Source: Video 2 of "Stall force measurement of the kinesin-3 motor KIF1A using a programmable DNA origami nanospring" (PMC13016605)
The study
The authors use a coil-like DNA origami spring (nanospring) to measure the force of single KIF1A motors, wild-type and carrying mutations of KIF1A-associated neurological disorder. It is a cell-free assay with purified proteins: human KIF1A (residues 1–393, leucine-zipper dimer) is coupled to one end of the spring, and an inert KIF5B (G234A), which binds microtubules but does not walk, to the other end as an anchor. Microtubules of porcine tubulin are stuck to glass; 1 mM ATP, 25 °C.

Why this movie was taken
It is the example for the P305L mutant, cited with the homodimer data; P305 lies next to the K-loop, which interacts with tubulin. The single grey channel is Cy3 fluorescence from dyes spaced along the nanospring; the motors are not labelled. The shape and length of the spot report spring extension, hence force. Recording was generally at 33 frames per second, 65 nm per pixel; played at 1× speed. No clock or scale bar is seen in the two frames supplied, and many frames are duplicates.

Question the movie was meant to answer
How do the shape, length and orientation of the nanospring spot change over time with the P305L motor attached?

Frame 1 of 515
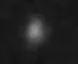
A single KIF1A dimer carrying P305L is pitted against a DNA spring, with only the spring's Cy3 dyes visible. The inert KIF5B anchor should hold one end on the microtubule while KIF1A, at the other, hydrolyses ATP and steps toward the plus end, stretching the coil until the restoring force stalls it or pulls it off. The spring would then recoil, and the motor could rebind and pull again.

In neurons, KIF1A hauls synaptic vesicle precursors along axons, so holding on under load matters. Its lysine-rich K-loop is known to attract tubulin's acidic tails, helping the motor land and rebind quickly. P305L lies beside this loop and, in other work, weakens microtubule binding, so the mutant probably pulls less far or lets go sooner. The experiment tests this through spring extension.

At this moment the spring is compact: its dyes merge into one spot, only slightly longer than wide, with no drawn-out line between anchor and motor. The motor is therefore probably exerting little force, either detached or bound close to the anchor; one frame cannot separate these. The slight elongation could be modest extension or a loose coil blurred by diffraction, and the unlabelled microtubule leaves the pulling axis unknown.

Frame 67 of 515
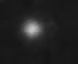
The P305L motor makes what looks like its first load-bearing attachment in this interval, and it lasts only about a third of a second. Before and after it, the spring is a slack coil on its KIF5B anchor: the centre jumps in all directions, by about a quarter of the spot's width from one frame to the next, and its slight long axis keeps changing. The elongation in the first frame belongs to this tumbling.

About 0.8 s in, the coil moves about 0.4 of its width to one side and stays there. Its centre then wobbles by only about a twentieth of its width, and its outline is steadily about 1.2 times longer than wide, along the same line as the displacement. A spring held at both ends, by KIF5B and by KIF1A on the microtubule, should look like this, because the second attachment quiets the thermal swing and draws out the coil.

At about 1.1 s the hold ends within one frame and the coil returns to swinging about its old centre. That fits detachment and recoil, and it shows the anchor held. The start takes only one or two frames, too quick to show KIF1A walking out, so the motor may have caught the microtubule while the coil was already swung outward. Brief sticking to the glass would look similar in a single event.

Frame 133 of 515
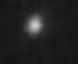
The P305L motor takes hold a second time, for about 0.6 s, and then lets go. From about 2.1 to 2.7 s the coil sits at the same outer position as in the first hold, about 0.4 of its width from its resting centre. It stays about 1.25 times longer than wide, along the line pointing from rest to that position, and hardly wobbles. Two holds with the same place and the same axis are what KIF1A pulling along one fixed microtubule should give, and they make chance thermal swinging or random sticking to glass less likely. The stretch does not grow during the hold, so this is a plateau, perhaps a stall at low extension; its start within about two frames hides any walking phase.

The hold ends in one or two frames. For the remaining 1.3 s the coil tumbles freely about its old centre, its weak long axis pointing every way and its spot alternately broad and dim, then tight and bright, as a slack coil on KIF5B changes shape or depth.

The K-loop is known to help wild-type KIF1A rebind quickly after load pulls it off (PMC7844421). P305L rebound here after about a second off, so the mutant can still recapture the microtubule.

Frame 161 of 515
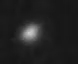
The P305L motor stays off the microtubule over this interval of just under a second, and the spring remains a slack coil swinging about KIF5B. Its centre keeps jumping back and forth, typically by about a fifth of its width per frame and over some 0.7 of its width in all, with no side preferred. It reaches the outer position of the earlier holds only for single frames, too briefly to count as attachment.

The coil is mostly nearly round. Once it broadens, dims and becomes about 1.4 times longer than wide, but for one frame and along a line far from the earlier pulling axis, so this is better read as a bent or loosened coil than as loading.

The oblique elongation at the end is modest, lies well away from the earlier pulling axis, and appears while the coil is on the opposite side of its resting position. Thermal bending is therefore its likeliest cause.

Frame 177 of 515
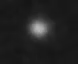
The oblique elongation was not the start of a sustained pull: the spring returns to thermal tumbling, so the P305L motor is probably still detached, or held too briefly to load the coil. Within about a tenth of a second the coil's slight long axis tilts the opposite way, then turns again, and the coil becomes nearly round. A brief weak attachment that let go remains possible, but a motor on a fixed microtubule would not be expected to stretch the spring along several axes in so short a time.

Over the last tenth of a second or so, the compact coil shifts by roughly a third of its width without drawing out into a line. KIF1A stepping away from a fixed anchor should lengthen the spring as its centre moves, so this looks more like a slack coil swinging about KIF5B. A small slip of the anchor would look similar; a return swing would argue against it.

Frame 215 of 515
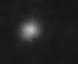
The P305L motor still has not regained a lasting hold over a little more than a second, and the spring keeps swinging as a slack coil on KIF5B. Its centre does not settle anywhere: it jumps by about a quarter of its width per frame and covers some 0.7 of its width overall, always around the same resting position, which argues against an anchor slip.

The coil broadens and dims, tightens and brightens, and its slight long axis points in very different directions from one frame to the next, as expected of tumbling. At one moment it is about 1.4 times longer than wide along nearly the earlier pulling axis, but it lies only partway out and soon swings back. A very brief attachment could do this, though it is no stronger than the thermal changes around it.

The spring keeps KIF1A close to the microtubule, so it should meet it many times. That none of these encounters now leads to a lasting hold fits the weakened strong binding reported for P305L (PMC11219953), but one molecule's quiet stretch cannot give a rebinding rate.

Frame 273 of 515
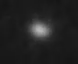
For nearly all of this 1.8 s the P305L motor remains off, and at the very end it has probably caught the microtubule a third time. Until then the coil swings about KIF5B by up to about 0.8 of its width, passing the outer position of the earlier holds only for single frames. Its oblique elongations last one frame each and lie along different lines, some with a dense end and a dimmer tail; a bent coil seen in projection explains these better than a pull.

In the last two frames the coil moves outward to the same place where it was held before, and it is again about 1.3 times longer than wide along the same line. The match in both position and axis suggests that KIF1A is bound once more, although one frame of agreement could still be a chance swing.

The motor had been off for about 5.5 s, far longer than its first gap of about a second. P305L therefore seems to rebind irregularly, as expected if each encounter has only a small chance of becoming a strong attachment.

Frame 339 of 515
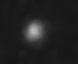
The P305L motor now holds the spring for about 1.4 s, longer than before, and then lets go. The coil sits about 0.4 of its width out from its resting centre, at the same place and along the same axis as in the two earlier holds. It stays about 1.3 times longer than wide and its centre wobbles by only about a twentieth of its width. Three matching holds are best explained by KIF1A repeatedly pulling the spring toward the same end of one microtubule, presumably the plus end.

The stretch neither grows nor shrinks during the hold. A motor whose steps are balanced by the spring would give such a plateau, so this may be a low-force stall, but a motor bound without stepping would look the same. In the study's wild-type movie the plateaus are clearly longer, with the spot about 1.6 times longer than wide, and the coil often draws out visibly before them. P305L therefore seems to hold a weaker stretch, although the two recordings are played at different speeds and their image scales may differ.

The hold ends at about 9.7 s: the coil crosses to the other side of its resting position within about 0.1 s and tumbles again, its long axis turning freely, as after detachment and recoil.

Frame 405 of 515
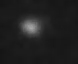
The P305L motor does not rebind lastingly over these two seconds, and the nanospring again behaves like a slack coil tethered only by KIF5B. Its centre swings over some 0.7 of its width around the old resting position, and its weak long axis keeps turning, so the anchor held when the motor let go. The coil visits the outer position of the holds for no more than two frames at a time and is nearly round there, so any attachment was too short to load it.

The contrast with the preceding hold is informative: the same spring, with the same dyes, swings several times more widely once the motor is off. Quiet, outward and steadily elongated therefore means held at both ends, and restless means held at one.

The spot's total Cy3 signal is about 6% lower than in the first seconds and has not recovered, which fits a little dye bleaching. The larger frame-to-frame dimming, which reverses, is probably loosening or movement in depth. Neither is evidence of force.

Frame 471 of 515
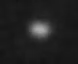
The P305L motor catches the microtubule a fourth time and is still holding the spring at the end of this interval. For the first 0.8 s the coil swings freely, jumping by about a third of its width per frame. Then, within about two frames, it reaches the outer position of the earlier holds and stays there for the remaining 1.2 s, about 1.3 times longer than wide along the same axis, with its swing reduced several fold.

The motor is held well away from the anchor's resting centre, so this is not a slack coil bound close to KIF5B: the spring is drawn out modestly and stays so. The held centre creeps by about a tenth of its width over the second, but the coil does not shorten, so a slow shift of the anchor or microtubule fits better than KIF1A slipping back.

P305L had been off for about 3.4 s this time. In other work P305L walks at about half the wild-type speed and runs about a seventh as far (PMC11219953). A motor that still pulls, but spends most of its time detached, agrees with that picture.

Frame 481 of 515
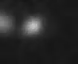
The P305L motor lets go, ending its fourth hold after about 1.4 s. The coil stays steady at its outer position, elongated along the pulling axis, for another 0.15 s or so. Then in a single frame it jumps by more than half its width, back toward and past its resting centre, becoming nearly round. A stretched spring released at one end should recoil this fast, so detachment of KIF1A explains it well. The coil then swings back and forth again, with its long axis turning, as a coil held only by KIF5B.

A second Cy3-bearing object also appears beside it within about 0.06 s, partly outside the field. It is probably another nanospring diffusing in solution near the surface. KIF1A walking at about a micrometre per second would cover only some 60 nm in that time, too little for this arrival. No line joins the two and the original coil has not dimmed, so this is unlikely to be its own stretched or broken end. It arrives a few frames after the release, so it did not visibly cause it.

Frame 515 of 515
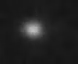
The visiting Cy3-bearing object was almost certainly a separate nanospring diffusing past, or two of them. It disappears within a frame, is absent for about 0.15 s, and then a broad, dim spot reappears touching the tethered coil's outline and leaves the field over the next 0.1 s. Objects that come and go this fast are unattached and move in and out of focus. The apparent bridge between the two lasts one frame and is probably overlapping blur, not DNA stretched by KIF1A.

The tethered spring goes on fluctuating around KIF5B for the rest of the last second, swinging over up to about 0.6 of its width with its axis turning, so the P305L motor is not holding it. Its mean position has moved by a little over a tenth of its width from that of earlier free periods, so a small anchor slip is possible. The final lean along the pulling axis appears at the resting position, not the outer one, so it is no new hold.

Across the movie P305L KIF1A held the spring four times, for about 0.3, 0.6, 1.4 and 1.4 s, always at the same place and along the same axis. The mutant can thus bind and sustain a modest stretch, but it was off about three quarters of the time.

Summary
The inert KIF5B holds one end of the DNA spring on a microtubule. At the other end, KIF1A should use ATP to step away and stretch the coil until it stalls or lets go. In other work P305L weakens strong microtubule binding and cuts speed by about half and run length about sevenfold (PMC11219953).

Over about 15.6 s (at 33 frames per second) the spring switches between two states. Most of the time it is a slack coil swinging about KIF5B. Four times, at about 0.8–1.1, 2.1–2.7, 8.3–9.7 and 13.0–14.4 s, it moves out to the same place and stays there, steady and modestly elongated along the same axis. Each hold starts and ends within a few frames. This is best explained by P305L KIF1A repeatedly binding, holding the spring under modest stretch, and detaching. Between holds the coil returns to nearly the same centre, so the anchor held, apart from a possible small slip at the end. A separate nanospring, or two, drifts past at about 14.5–14.9 s.

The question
The movie answers this well for shape and orientation. When slack, the nanospring spot is nearly round on average, its weak long axis turns in all directions, and its centre swings over some 0.7 of its width. When held (frames 27–37, 71–90, 273–319 and 431–476, about a quarter of the movie), its centre lies about 0.4 of its width from rest, wobbles several times less, and its outline is 1.2–1.3 times longer than wide along the line of displacement. The length stays on a plateau within each hold. The study's wild-type movie shows the same alternation, with a longer spot (about 1.6 times longer than wide) that often draws out visibly first. This suggests a weaker pull for P305L, but playback speed differs and image scale may differ, and without a force calibration no stall force can be read.

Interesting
1. All four holds share one position and axis. A stall at a fixed force would do this, and so would repeated capture at one favoured site. Confidence in attachment is fairly high, in active stalling lower. Repeating the assay with the non-hydrolysable ATP analogue AMP-PNP would test it, since a motor that binds without stepping should stop at varied extensions.

2. Each hold begins within one or two frames, too fast to see the motor walk out. Thermal swinging may carry KIF1A outward so that it catches the microtubule with the spring already extended. This is a guess, because the held position lies at the outer edge of the free swing. Faster recording with a differently coloured dye on the motor end would show whether it lands far out or walks there.

3. The waiting times between holds are uneven, about 1.0, 5.5 and 3.4 s. They may reflect rare conversion of encounters into strong binding, since in other work the K-loop of P305L still contacts tubulin (PMC11219953). Three gaps from one molecule cannot give a rate. Many springs, with wild-type, P305L and K-loop-altered motors, would.

